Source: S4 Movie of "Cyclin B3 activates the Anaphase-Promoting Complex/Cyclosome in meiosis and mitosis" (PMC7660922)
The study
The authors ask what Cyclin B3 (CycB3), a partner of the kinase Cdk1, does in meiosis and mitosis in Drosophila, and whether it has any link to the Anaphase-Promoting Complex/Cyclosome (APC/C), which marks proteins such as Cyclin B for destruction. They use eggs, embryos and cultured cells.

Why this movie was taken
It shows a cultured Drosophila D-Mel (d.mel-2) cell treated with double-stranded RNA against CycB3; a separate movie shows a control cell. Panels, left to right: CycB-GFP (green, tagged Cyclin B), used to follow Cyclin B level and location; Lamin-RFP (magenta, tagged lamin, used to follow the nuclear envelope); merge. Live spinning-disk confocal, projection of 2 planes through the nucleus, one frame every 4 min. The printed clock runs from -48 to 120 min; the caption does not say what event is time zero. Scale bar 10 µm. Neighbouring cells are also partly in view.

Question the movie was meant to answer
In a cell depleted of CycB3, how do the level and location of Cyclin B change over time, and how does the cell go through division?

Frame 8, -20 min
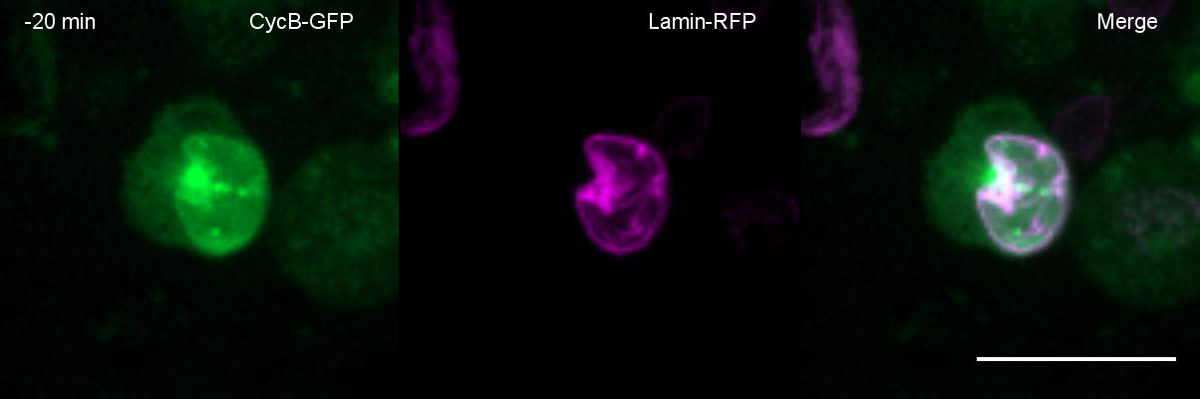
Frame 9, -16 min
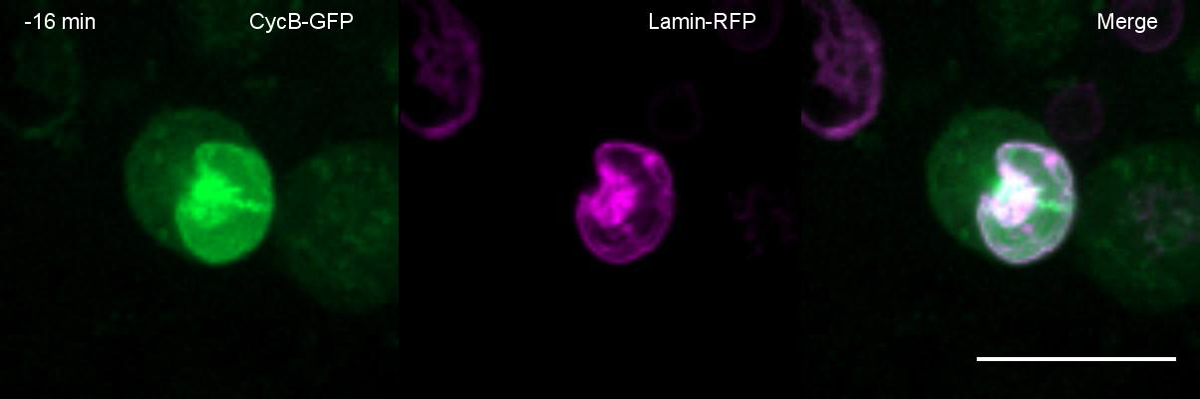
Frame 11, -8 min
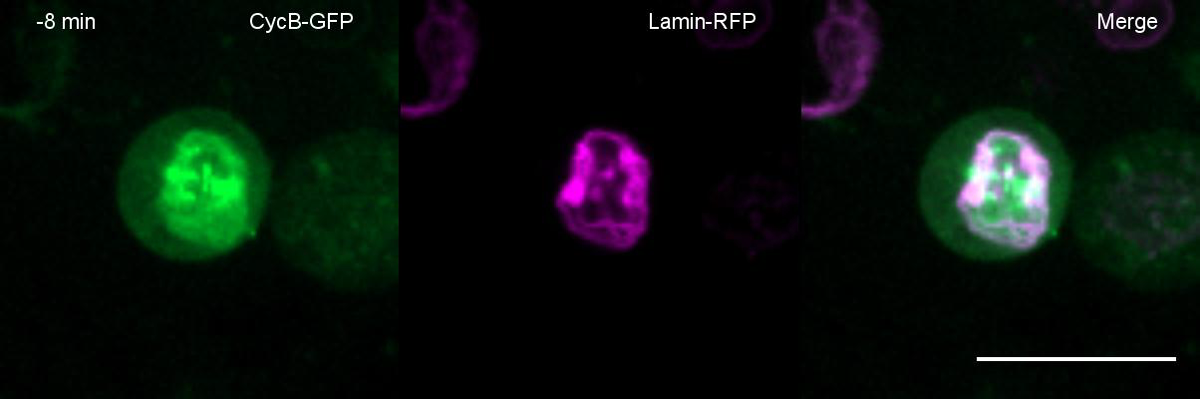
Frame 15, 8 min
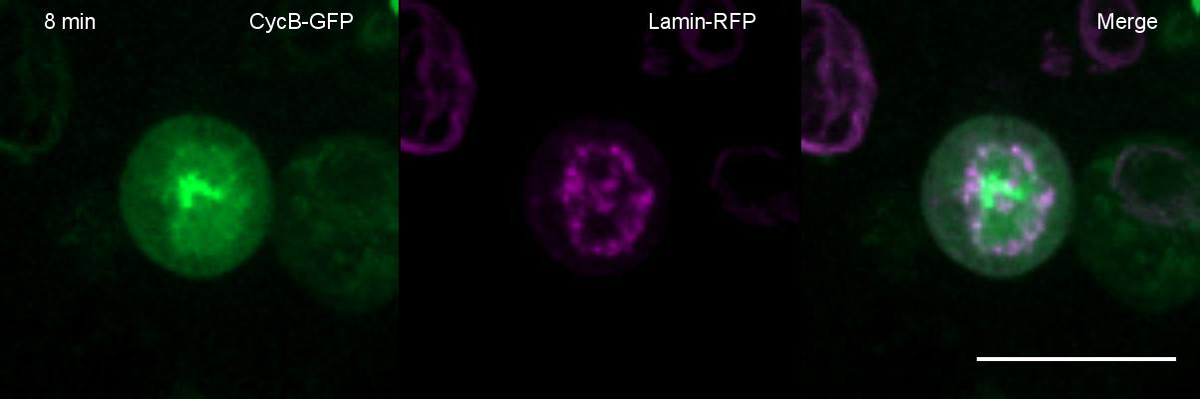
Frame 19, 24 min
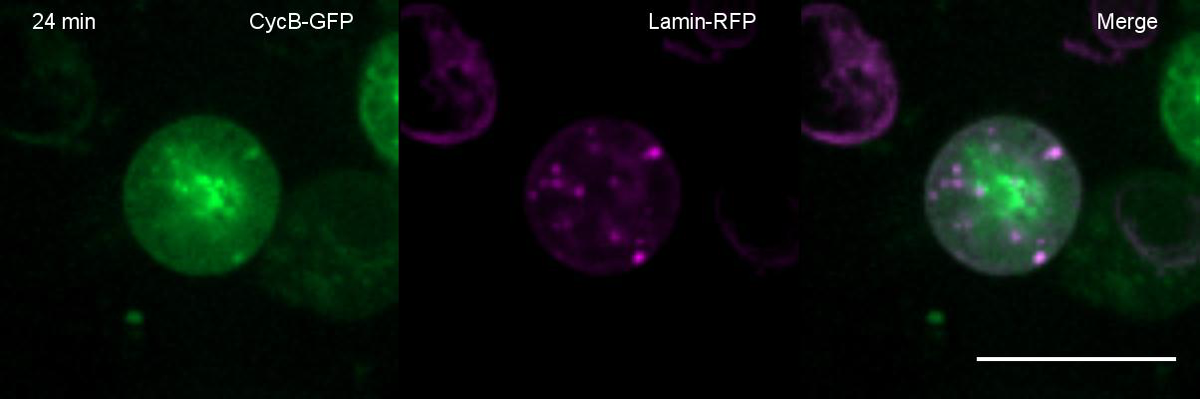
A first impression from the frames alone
Much of the long mitosis is spent before a bipolar spindle is visible: two opposed Cyclin B patches merge into one star, then a spindle appears on a tilted axis. Seen: at -8 to 4 min CycB-GFP lies in two patches beside opposing lamina masses. By 8-16 min these become one compact central mass with rays. It loosens at 24 min, and a bipolar spindle is clear only at 28 min, on an axis oblique to the earlier one. Visible spindle assembly therefore takes about 28 of the roughly 44 min before spindle Cyclin B loss, longer than the roughly 20 min recorded for the matched control's whole interval. Inference: the poles may have transiently collapsed, or chromosomes and Cyclin B gathered while the poles stayed apart, or the spindle was viewed end-on and then tilted. If collapse or slow assembly is real, part of the delay could come from prometaphase and the checkpoint, rather than only from weak APC/C activation after metaphase. The summary's reading does not separate these.

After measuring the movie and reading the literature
Star stage looks like ordinary chromosome gathering
In one fly cell lacking Cyclin B3, two Cyclin B patches run together before a two-ended spindle is seen, but a control cell's chromosomes also merge this way, and much of the apparent lateness comes from when the clock was set to zero.

The key tests cannot be run on these movies: there is no centrosome, tubulin or DNA label in S4, no z-stack, and no checkpoint co-depletion. What follows is geometry and timing in five cells: three depleted (S2, S4, S5), two control (S1, S3).

The pattern is real in S4 (1 of 1). Two Cyclin B patches inside the nucleus go from 2.1 to 1.0 um apart between -8 and 8 min, form a star, and ordered fibres appear at 24-28 min on an axis turned by about 35-40 degrees. Saturation affects brightness, not this geometry.

It does not need moving poles and is not specific to depletion. Chromatin alone merges from two masses to one in depleted S2 and in control S1. Depleted S5 shows a weaker Cyclin B merger; control S3 shows no clean one. The gathering resembles the known prometaphase rosette, in which poles may appear unseparated in projection. That the S4 mass is chromosomes remains inference. An end-on spindle for part of the time is possible; collapse is unlikely but not excluded.

The lateness is mostly relative to a badly matched zero. Lamin release is half complete at about 8-12 min in S4 but about -4 to 0 min in S3 and S5. From that event a bipolar structure takes about 14-18 min in S4, 10-14 in S5 and 6-14 in S3, with 4-min frames. Against my reading, S4 remains slightly slower, its lamina may truly break down slowly, and S3 shows paired dots as early as 4-8 min; I therefore withdraw my claim that S3 and S4 spend equal shares before bipolarity. The total, 44-48 min, lies within the control spread; control S1 takes 51.

An early delay in depleted cells counts one clear case in three. S2 forms a stable narrow plate only near 81 min, against 21-24 in control S1. S5 has spindle fibres by about 8-12 min and then waits more than 200 min, which fits the authors' late-acting model. S4 is doubtful.

The paper shows this cell at 0, 28 and 48 min and plots only envelope breakdown to anaphase, never splitting it. Early delay after Cyclin B3 loss is known in worm embryos, with alignment defects in a human-cell preprint. What remains is a modest caution: alignment was not scored separately, and one filmed cell suggests it sometimes should be.

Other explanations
(a) End-on spindle tilting into view: about 14%, and it can coexist with the best explanation. For: 2-plane projection, sudden ordered fibres on a new axis; in HeLa, centrosomes that look unseparated in projection can be apart in z. Against: would need 12-16 min end-on; no z-stack. (b) True pole collapse or monopolar stage: about 6%. Cannot be tested without a centrosome marker; chromatin alone gives the merger in control S1 and RNAi S2. (c) Genuinely slow spindle assembly in S4: about 5% as the main cause. A few minutes remain after re-timing, about the 4-min sampling. Slow lamina breakdown could itself be real rather than a time-zero choice; one cell cannot tell. (d) Cell-to-cell spread with no CycB3 effect on total duration (separate question, not in the sum): strong for this cell. 44-48 min is within the control range: control NEB-to-anaphase is about 30 min, SD 14 (CycB-GFP), roughly half of H2A controls exceed about 55 min, and control S1 takes 51 min.

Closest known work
Nearest for the pattern: PMC5832872 (opened), the prometaphase rosette in normal HeLa cells; same gathering then plate, different organism and label. Nearest for the idea of an early delay: PMC2991249 (opened), worm cyb-3 RNAi lengthens prophase and prometaphase 2-3 fold, impairs congression, with a checkpoint-dependent metaphase delay; and PMC13648654 (preprint, opened), human cyclin B3 depletion gives alignment defects and an Mps1-dependent delay. PMC6003134 (opened): wild-type S2 cells, 56% prometaphase to 28% metaphase, so a long prometaphase is normal in a related line. PMC7660922 (source, opened): reports the delay without dividing it. Not opened: PMC3411242, PMC5100870. Left as new: only that one fly cell (S2) shows a long unaligned stage after CycB3 RNAi that the paper did not score.

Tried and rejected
My earlier argument that S4 (28/44 = 64%) and S3 (12/20 = 60%) spend the same share before bipolarity is withdrawn: S3 already shows paired dots at 4-8 min, so its share is 20-60% depending on criterion. Fibre coherence misses the S3 spindle (0.03-0.13 at 4-16 min), so S3 was timed by dots. First lamin-release and nuclear/cytoplasmic test used masks that jumped onto neighbours; redone with fixed circles, where S5 values after about 24 min still fluctuate and are not used. Two-means after 20 min in S4 follows scattered dots, not poles. Radial second harmonic rose only from 0.05 to 0.14, not decisive. Missing and not possible here: tubulin, centrosome and DNA labels in the same cell, z-stacks, Mad2 co-depletion, and scoring of the unpublished cells.

